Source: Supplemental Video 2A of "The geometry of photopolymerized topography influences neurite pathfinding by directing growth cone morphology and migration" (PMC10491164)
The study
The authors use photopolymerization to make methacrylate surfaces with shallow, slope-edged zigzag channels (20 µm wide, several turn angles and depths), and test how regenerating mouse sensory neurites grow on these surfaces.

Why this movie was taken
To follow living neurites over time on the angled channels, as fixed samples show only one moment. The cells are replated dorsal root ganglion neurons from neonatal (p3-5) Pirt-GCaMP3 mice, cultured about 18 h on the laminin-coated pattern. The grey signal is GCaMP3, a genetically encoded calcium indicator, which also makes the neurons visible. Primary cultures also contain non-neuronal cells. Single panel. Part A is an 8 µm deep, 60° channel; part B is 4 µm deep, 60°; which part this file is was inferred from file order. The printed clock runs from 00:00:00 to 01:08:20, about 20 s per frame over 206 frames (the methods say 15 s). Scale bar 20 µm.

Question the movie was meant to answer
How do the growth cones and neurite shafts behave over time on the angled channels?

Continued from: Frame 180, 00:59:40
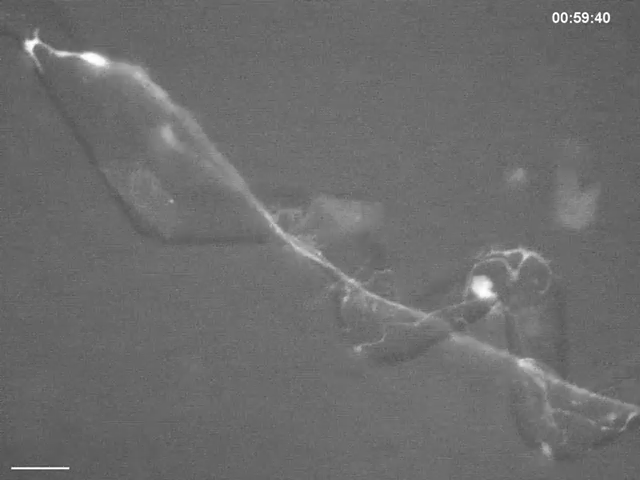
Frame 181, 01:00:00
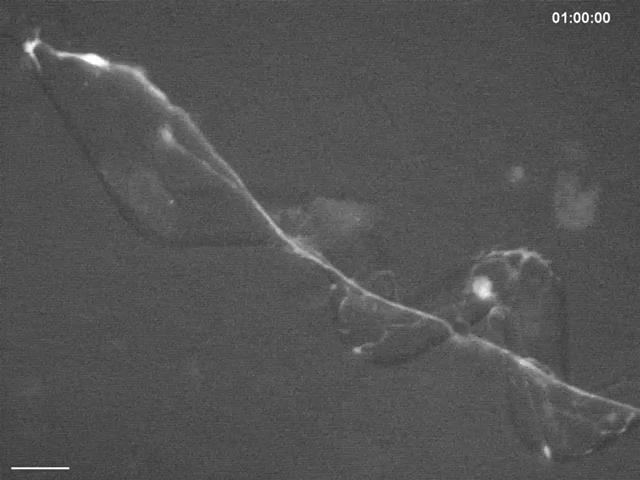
The neurites hold their arrangement over these 20 seconds. The shaft, its forks, the foothold near the lower wall and the outermost growth cone-like swelling neither advance nor slip, so tension and adhesion still appear balanced.

Focus has returned to the shaft, which is now a sharp line with a small step where it meets the channel's inner corner, beside a dark round feature. The step is not new: it has been building since about 00:47, as the shaft on the side of the outermost swelling crept 2 to 3 µm sideways while its crossing of the corner scarcely moved. A tensioned neurite should be straight between supports, so the shaft is probably held at the wall edge while something pulls the neighbouring span aside.

The crossing line toward the round body vanishes while the foothold and part of its strand remain. Loss within one frame, as the shaft sharpens, fits a neurite lying at a different depth rather than retracting. The inner neurite again traces back to its junction with the bundle. The V above the round body softens without clear zippering, and the dimming includes the background, so it does not report calcium.

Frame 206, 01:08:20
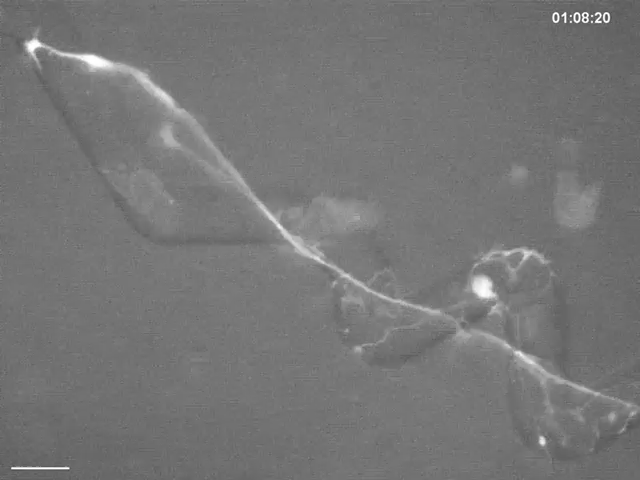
A fine branch inside the channel is losing its grip while the shaft above keeps shifting sideways. The branch descending from the last fork had kept its bright tip at the wall. That tip now moves about 4 µm back toward the shaft, mostly after 01:05:40, and becomes a compact bead, while the foothold and the outermost swelling stay in place. This fits a failed adhesion followed by actomyosin-driven retraction, although a bead of cytoplasm sliding along a fixed branch could look similar. The anchoring I described at 00:37:40 was therefore temporary.

The shaft's step at the inner corner persists as the spans on both sides move another 1 to 2 µm, and the last fork slides nearly 3 µm toward the outermost swelling, lengthening the split between shaft and branch. The foothold near the lower wall persists, but its strand's step relaxes into a gentler slope, suggesting that the local adhesion or side pull has eased. The crossing line toward the round body returns with focus.

The outermost growth cone-like swelling keeps its spikes without advancing, and the V above the round body persists. Over the movie, then, shafts that cut across bends shift sideways between changing anchor points while fine branches remodel within the bends. The brightening includes the background and does not report calcium.

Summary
Regenerating sensory neurites combine tip adhesion, shaft tension and adhesion to one another, and here these forces moved existing paths sideways more than they extended them. The main bundle already cut across successive bends at the start, so its original route was mostly not filmed. In the first six minutes the mid-bundle shaft slid about 3 µm off a bend and straightened. At the far end the outer neurite instead parted from its neighbour, jumping roughly 4 to 5 µm within about 20 seconds at 00:06:40, bowed away from the channel, and later relaxed only partly. Beyond the last fork, a kinked neurite first sagged into its bend, then flattened by between 6 and 7 µm from about 00:29 to 00:37:40, probably as an adhesion failed under tension. After about 00:47 the mid-bundle shaft crept sideways again, leaving a step at an inner corner. The outermost growth cone-like swelling kept spiky processes at the channel wall without clear net advance.

Fine neurites persisted inside the channel. A fork below the shaft collapsed by 00:29:00, a meshwork narrowed into a V by 00:46:20, and a branch tip moved back about 4 µm, mostly after 01:05:40. Focus changes hid or revealed many of these branches, and field-wide brightness changes prevented any calcium reading.

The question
The movie answers partly. Shafts are mobile: they can shorten across bends, and the two segments seen to leave a corner did not go back to it (00:00:00 against 00:19:20; 00:30:20 to 00:37:40). A second recording from this study also shows a shaft straightening across a bend. Straightening is not the only behaviour, however, since the outer neurite bowed outward and the shaft kept a step where it crossed a corner. Fine neurites can nevertheless remain along the channel, including one that probably passes beneath the shaft (00:59:40, 01:08:20).

For growth cones, the answer is weak. The leading tip stayed spiky and attached but stalled, so no growth cone was seen approaching a bend and then turning or climbing out. One field, with no flat control and uncertain channel depth, cannot show that the angle caused these behaviours.

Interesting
First, neurites join and part along their shafts. The gap between two mid-bundle strands, about 5 µm wide at 00:00:00, is narrower at 00:19:20 and nearly gone at 01:08:20, while the last fork slides about 13 µm after 00:29:00 and its split lengthens. In olfactory axons, adhesion closes such zippers and tension opens them [PMC5478281]; the movements here are clear, that mechanism moderately likely. Blocking NCAM or L1, or cutting one strand by laser, would test it.

Second, the second swelling moves toward the stalled tip by 00:29:00, spreads back, then rounds up by 00:56:40. Cytoplasm or organelles may redistribute without feeding advance; a membrane swelling is also possible. I am moderately sure of the movement. Labelled mitochondria, membrane and volume dyes would separate these.

Third, fine neurites and the shaft appear to occupy different heights, since they sharpen at different focus settings. Wall-attached branches might anchor a suspended shaft. The height difference is likely, the anchoring a guess. Confocal stacks, then laser-cutting branches and watching for shaft recoil, would test it.

